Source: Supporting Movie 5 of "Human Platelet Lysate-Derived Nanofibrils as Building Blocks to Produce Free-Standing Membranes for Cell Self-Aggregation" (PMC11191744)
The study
The authors make amyloid-like protein nanofibrils from human platelet lysate carrying methacryloyl groups (PLMA), using the ionic liquid cholinium tosylate. They dry the fibril suspension into thin membranes, seed human cells on top, and study how the cells and the membrane behave in culture.

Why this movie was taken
It is the live-imaging experiment on cells and membrane together. MG-63 human osteosarcoma cells expressing red fluorescent protein (RFP) were pipetted onto a membrane cast from 7.5 µL of fibril suspension made from 1% PLMA solution; the general seeding protocol is about 30,000 cells per membrane. Imaging was by confocal microscope with an incubation stage. The methods give one image per hour for 72 h; the file has 65 frames and no printed clock, so exact times are uncertain. Single panel. Orange is taken to be the RFP in the cells. The membrane was labelled with FITC, but no separate membrane colour is seen in the two frames checked, so its outline may not be directly visible. No scale bar is printed.

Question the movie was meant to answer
How do the tumour cells behave on the membrane over about three days, and does the cell-membrane assembly change?

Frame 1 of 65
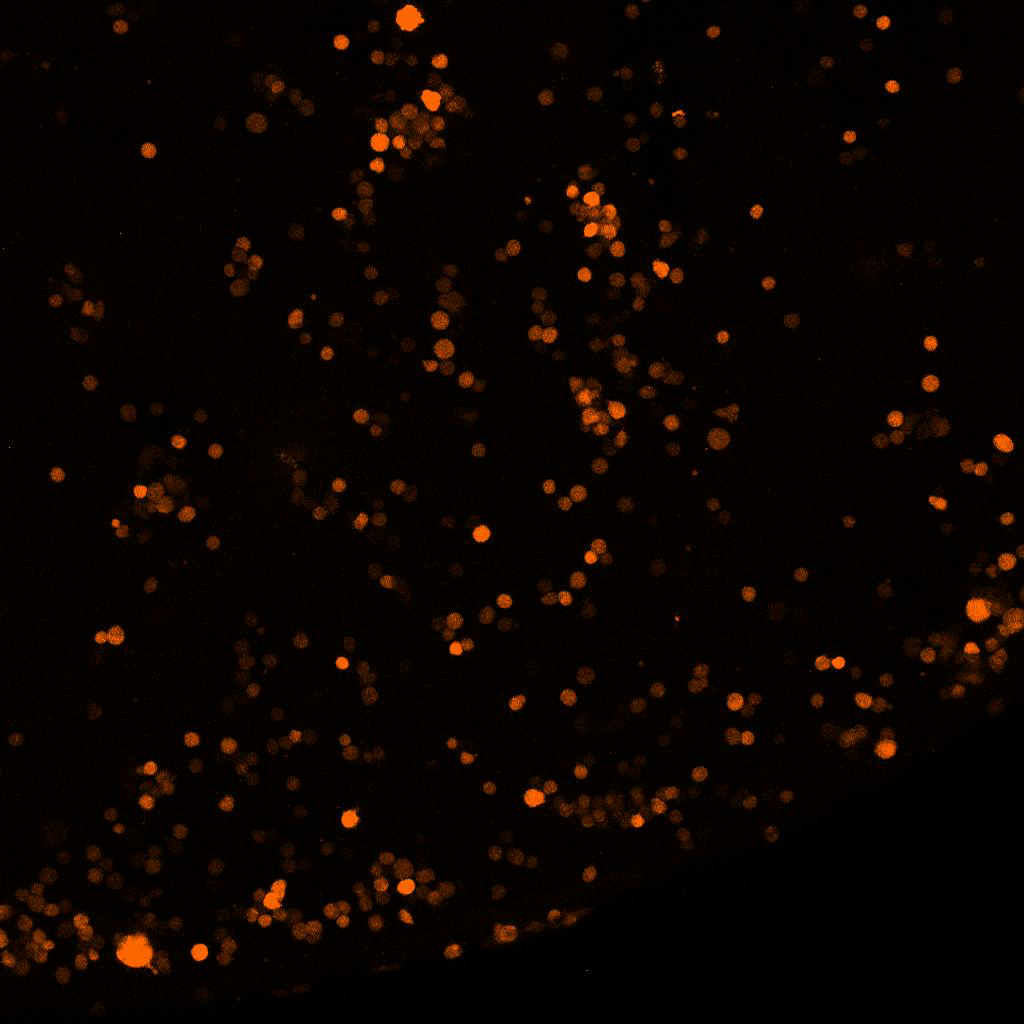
MG-63 cells, an osteosarcoma line with fibroblast-like, bone-lineage character, have just been seeded on the fibril membrane and have not yet spread. Almost every RFP-filled cell is a smooth sphere, alone or in loose clumps, as expected after enzymatic detachment, when integrin adhesions are lost and cortical actomyosin tension rounds the cell. RFP differs widely between cells, probably through unequal expression and different heights relative to the focal plane; the few very large, bright bodies are probably tight aggregates.

The substrate is a dried mat of amyloid-like fibrils built from platelet-lysate proteins. Such lysates contain adhesive proteins such as fibronectin and fibrinogen, so integrins could find ligands here, though this frame cannot show binding. In other settings, attached MG-63 cells flatten within hours, build focal adhesions and stress fibres, migrate and divide roughly daily, and their traction can deform a compliant sheet.

The cells stop at a curved boundary, with many collected just inside it. A very faint, even glow fills the spaces between cells and ends at the same curve, so this is most likely the rim of the membrane itself, seen through weak label or autofluorescence. The experiment asks whether the cells adhere, spread and multiply, and whether their collective pulling reshapes the membrane.

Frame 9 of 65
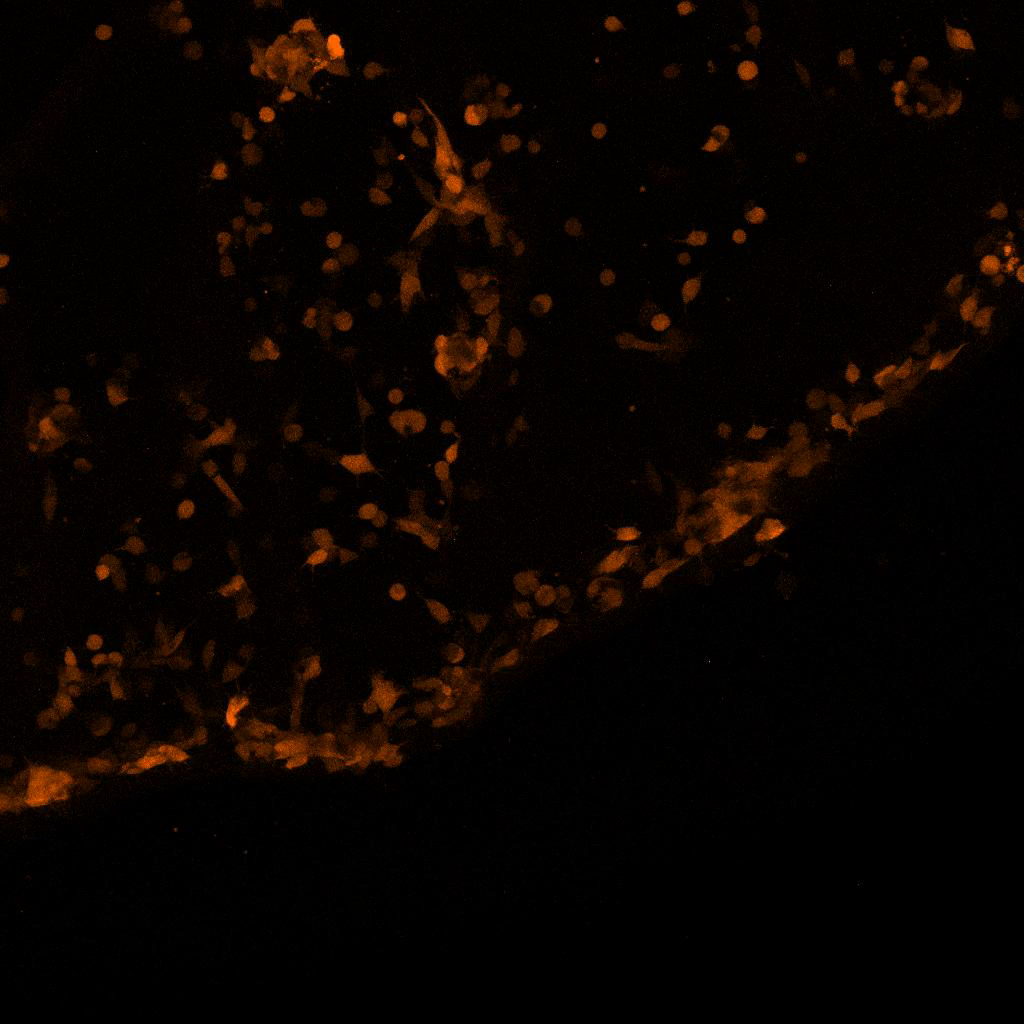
The MG-63 cells have attached and begun pulling, and the sheet beneath them is drawing inward. Cells stay round at first, then become angular and extend pointed processes, probably through integrin binding, actin-driven protrusion and new focal adhesions. Spreading is uneven: many interior cells remain spherical, while some loose clumps compact or become joined, elongated groups. RFP dims in many cells, as expected when the same cytoplasm flattens, though image settings also change during this interval.

The boundary retreats once spreading begins, carrying its cells with it. Landmark spacing is unchanged to frame 4, then shortens by about 13% by now, or 8-20% depending on direction and place, which drift alone cannot produce. The membrane's faint glow ends at the same edge, retreats with it, and is already crossed by a faint crease, so the mat is deforming and beginning to fold. Actomyosin traction on a compliant fibril mat is the likely cause. The rim cells now form a dense, edge-aligned band, probably gathered by the retracting margin, where a free edge yields most easily.

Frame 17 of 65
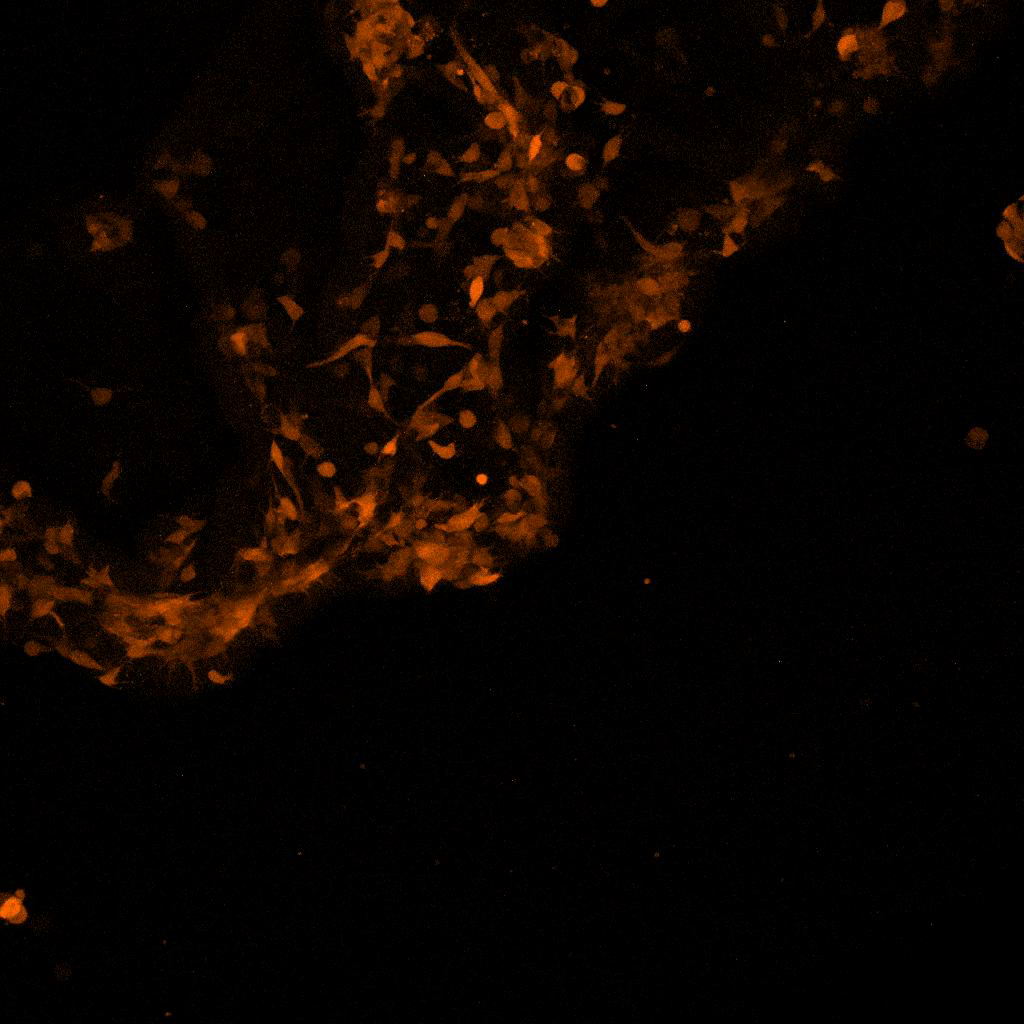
The MG-63 cells now act as a contractile network, and their sheet is folding as well as shrinking. Many of the remaining round cells spread into spindle or star shapes, and some reach toward neighbours, giving each cell more anchorage through which myosin can pull. The pull is steady: landmark spacing shortens by about 3-4% with every frame across the whole interval, with no burst and no sign of slowing yet.

The shrinkage is uneven. Recognisable interior clumps and the lower rim draw roughly 20-30% closer, but the side rim closes more than half its distance to the central aggregate. A dark strip between them narrows, and the membrane's faint glow is gathered into brighter ridges on both sides of the cell-rich interior, so folds add to true compaction. The once smooth rim becomes lobed and kinked, probably where cell-rich patches pull hardest. Cells beyond the lower rim band, with fine spikes, may sit on a curled edge.

Crowding here mainly reflects gathering, so it is not evidence of division. The few round cells outside shift independently of the sheet and are probably loose, not emigrating.

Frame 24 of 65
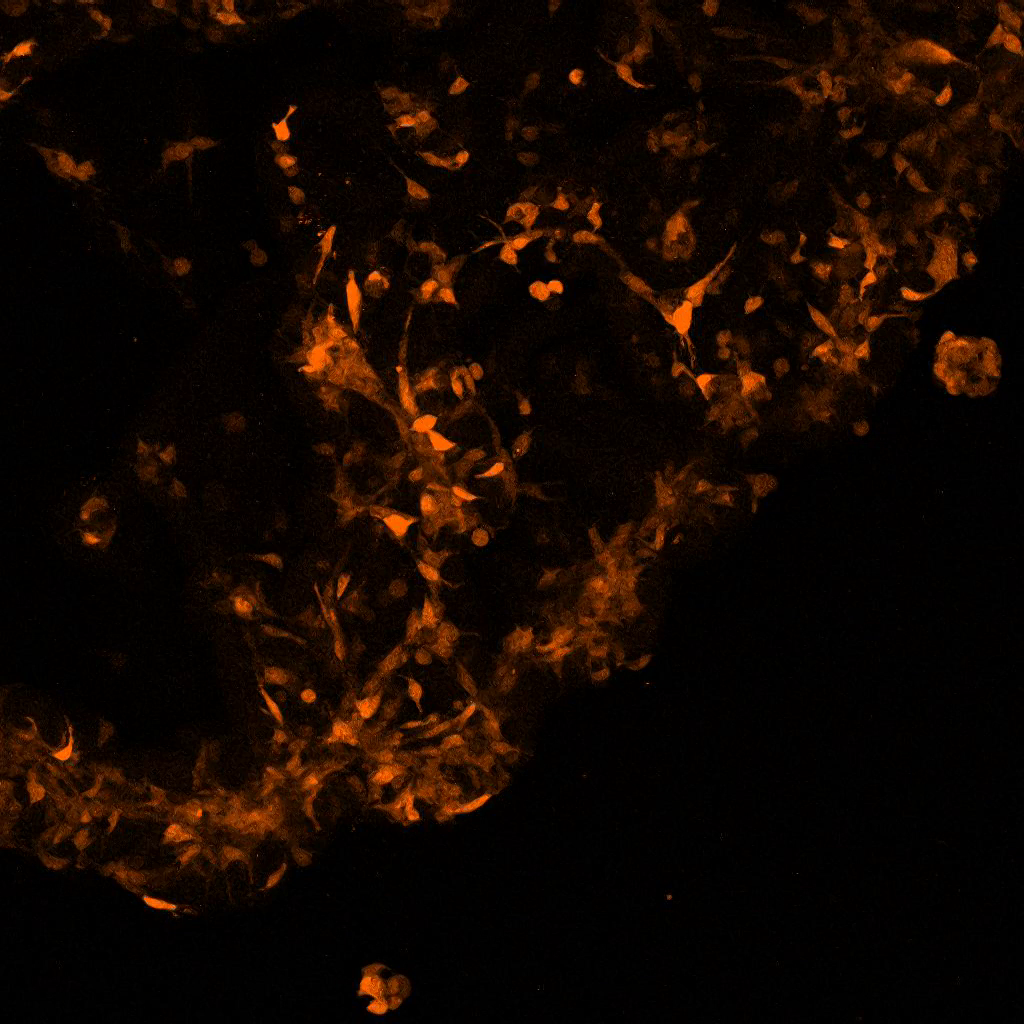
The MG-63 cells are tying themselves into tensile cords while the sheet keeps compacting, now more inside than at its rim. Spindle cells line up end to end between the central aggregate, the clumps below it and the lower rim, and one interior cell pulls out into a star with long arms joined to a chain of neighbours. Two aggregates along the main cord end about a quarter closer, while the rim lobe beyond them approaches by only about a tenth. Cells probably reinforce adhesions and align where tension is highest, so they pull along the same lines.

The large jump just after frame 17 is nearly rigid and probably field recentring; the real contraction is slower. Later, a cell-rich band enters from the far side and closes on the central aggregate, perhaps another margin or fold being drawn in.

Two rounded clusters outside the sheet stay compact and apparently unanchored, a reminder that spreading depends on adhesion. One bright round doublet persists too long to count as clear division.

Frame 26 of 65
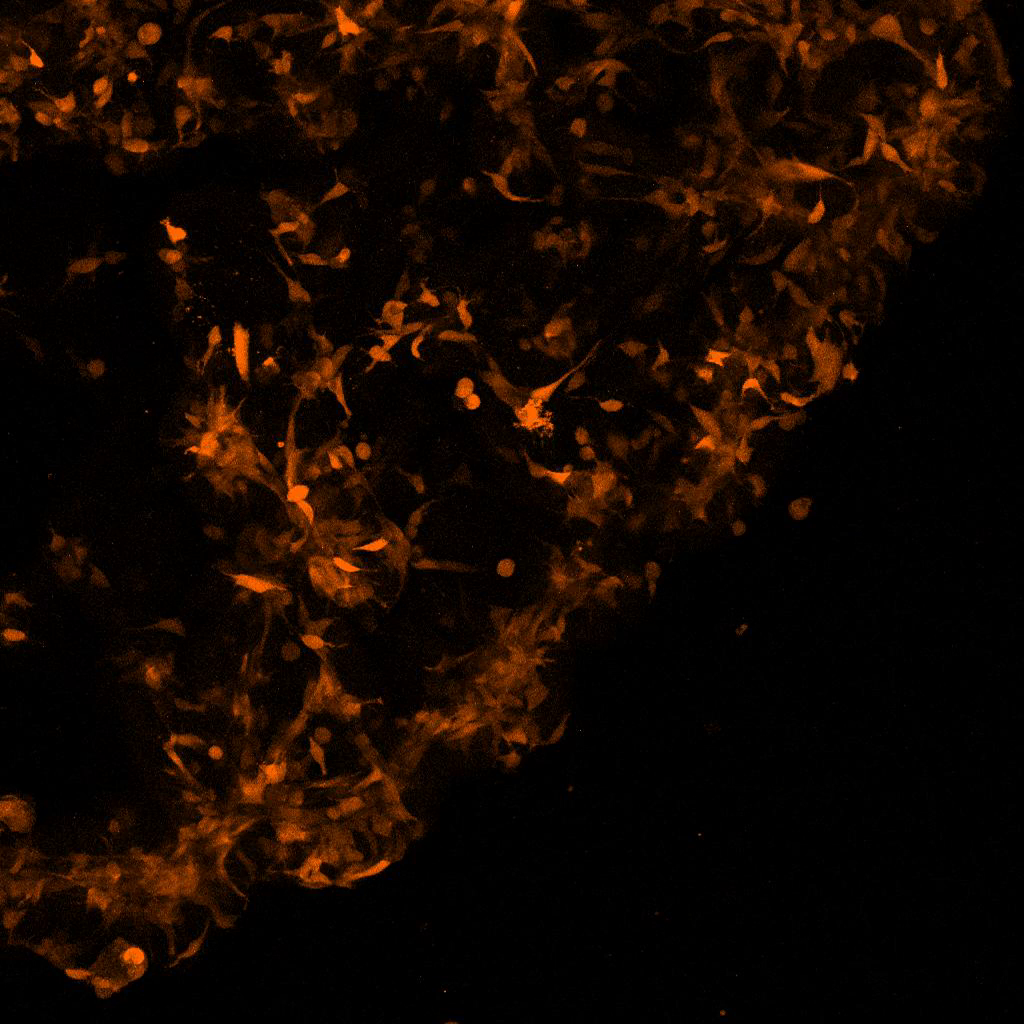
The network keeps tightening while probably losing one of its most stretched cells. The long-armed MG-63 cell on the chain is still whole in the previous frame; by the current one its body has become a ragged cluster of bright granules, next to an intact spindle neighbour that keeps its long arm. This fits apoptotic blebbing and fragmentation, perhaps after adhesion failed under tension. No death marker is present, so the cause stays open.

Most of the sheet's displacement is nearly rigid; beyond it, distances shorten by about 6% on average. The central aggregate and the bright cells farther along the cord end about 15% closer, and the far cell-rich band continues approaching that aggregate, but the lower rim closes by only a few percent. The aggregate also fans out fine spikes, consistent with continued protrusion and gripping.

The large outside cluster, which did not follow the sheet's earlier shift, has now gone, supporting weak anchorage. The round doublet merely turns without separating or spreading, so division remains unproven.

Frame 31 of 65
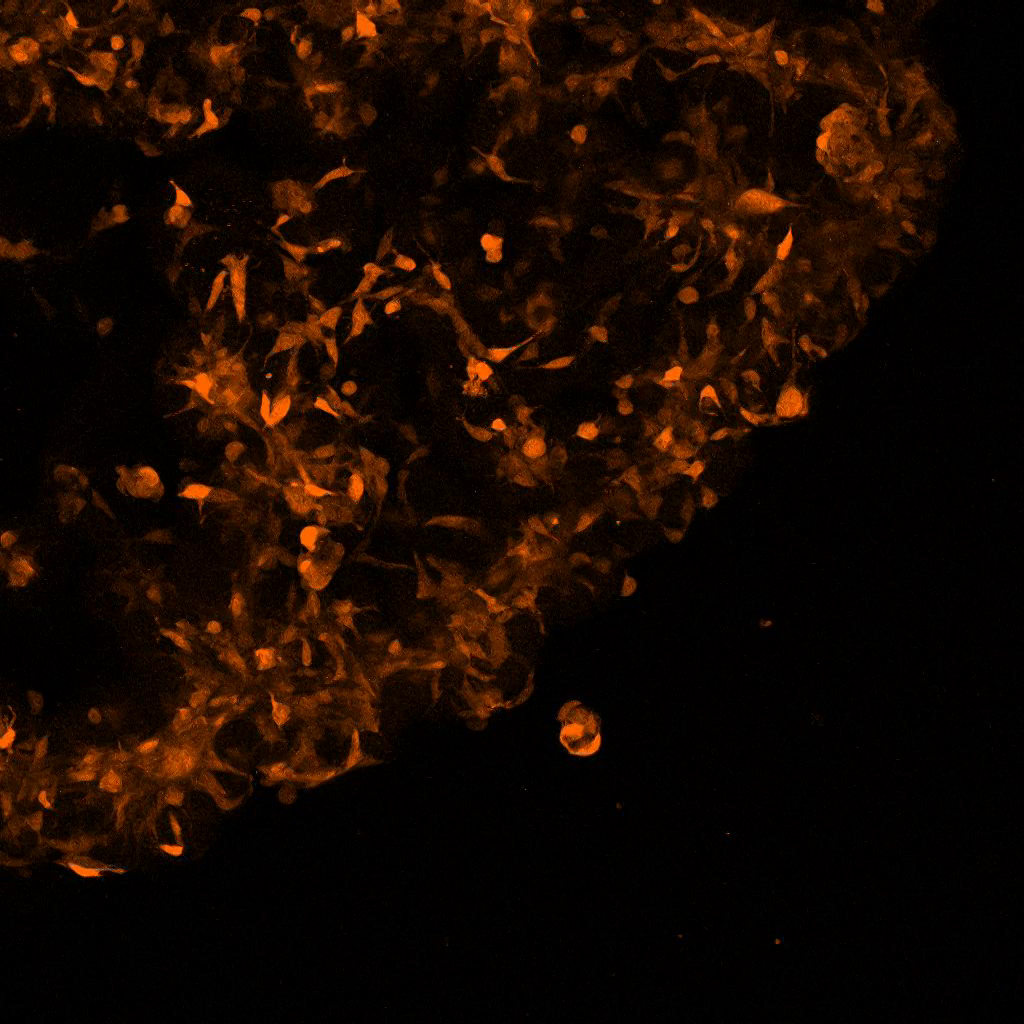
The MG-63 network is still compacting its sheet. Beyond the shared shift, the central aggregate and lower rim end about 10% closer. Cords between them shorten into a dense mat, probably as aligned cells keep pulling on the fibril layer.

Loose rounded clusters now also reach the sheet. Several single cells and clusters travel in a common direction independent of the sheet, so they are probably carried by medium flow or rolling rather than crawling. A cluster that sat over the lower rim crosses it in large steps, then slows and stays beside an interior clump, probably held by cell-cell contacts. Another appears abruptly over the far shoulder. Local cell gain can therefore come from recapture, not only division. The round doublet also leaves its neighbours, so it was weakly anchored.

The suspected dying cell becomes a smaller knot with fewer granules, supporting fragmentation, while the spindle cell beside it stays intact and its neighbours still form a continuous cord there.

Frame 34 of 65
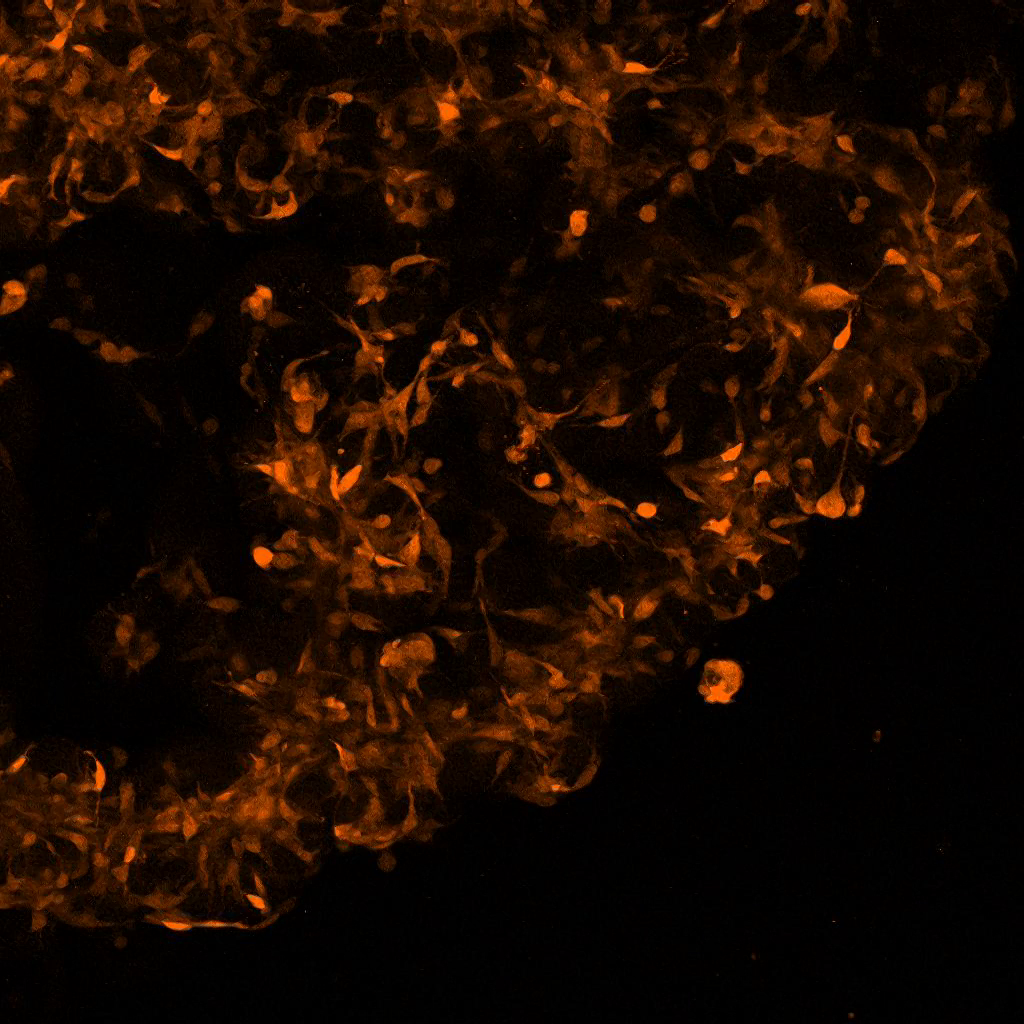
The MG-63 network is still bracing itself, while its sheet contracts slowly. Most displacement is a nearly rigid jump in the last step; beyond it, the central aggregate ends only about 3-6% closer to the side and lower rims. A cell on the lower mat extends a long, thin process toward interior cells, and together they form an almost continuous strand across the gap. Such a bridge could give myosin a new line of pull, though force is not measured.

The captured cluster stays with the sheet and its separate lobes look smoother, either through closer cell-cell contact or simply because it has turned. Another cluster appears to pass the central aggregate and lodge beyond it, but its track is ambiguous. The outside cluster slips along the rim, still rounded and unanchored.

The shoulder cluster leaves within one frame, so its earlier arrival was a passage, not recapture. The suspected dying cell remains granular; nearby bright rounded cells do not visibly divide.

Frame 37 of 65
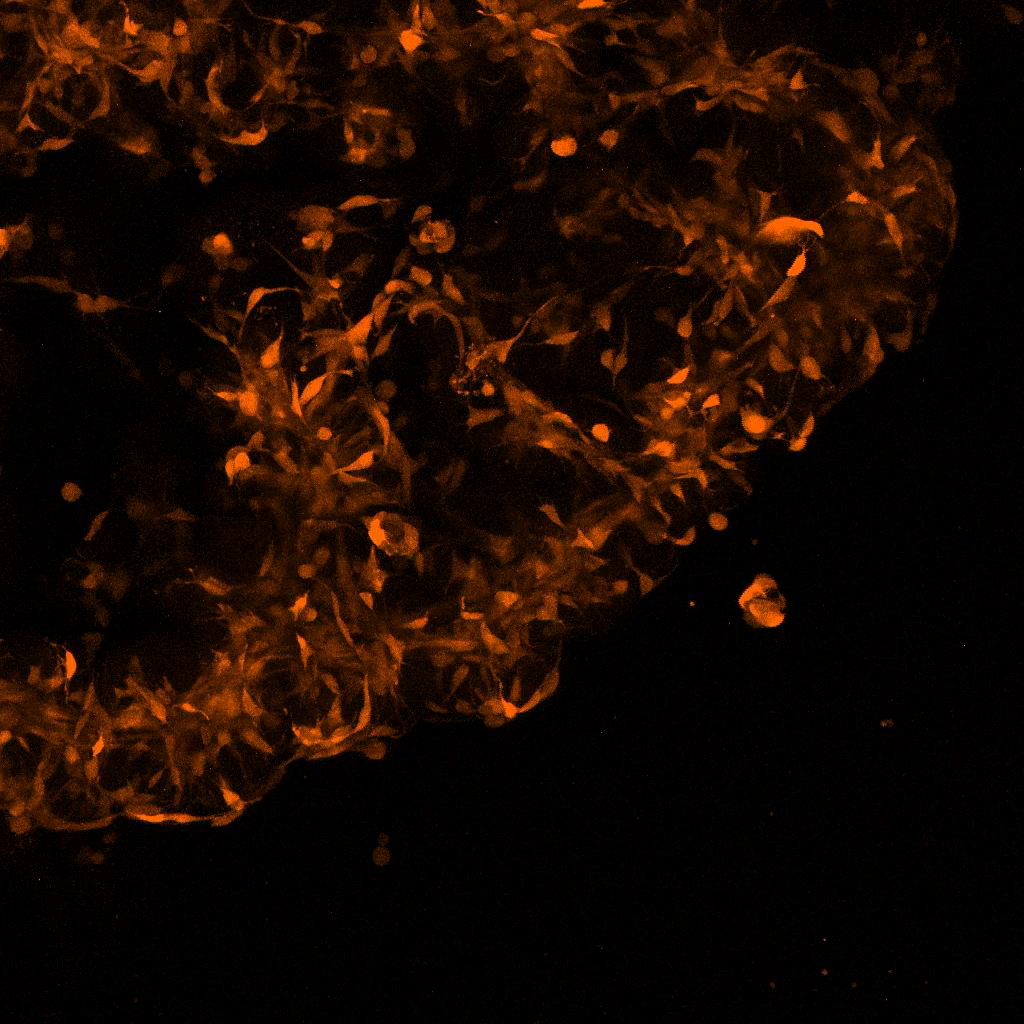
The MG-63 network is still tightening its sheet, but slowly. Most displacement is a shared shift; beyond it, the lower rim ends only about 3-5% closer to the interior aggregates, while the curved shoulder draws in somewhat more. The cord running from the suspected dying cell toward the lower rim thickens into a more continuous band without clearly shortening, probably as cells pile in and align along a line already under tension.

Not every link holds. The strand spanning the interior gap thins and is no longer visible, so that bridge was short-lived, through detachment, retraction or loss of focus. The dying cell's knot loosens into scattered granules, strengthening the case for fragmentation.

The captured cluster has not stably fused: it turns lobed and ring-like again and slips relative to nearby cells, so its hold is weak. Another rounded cluster appears above the cords and keeps moving, while the one outside rotates without spreading.

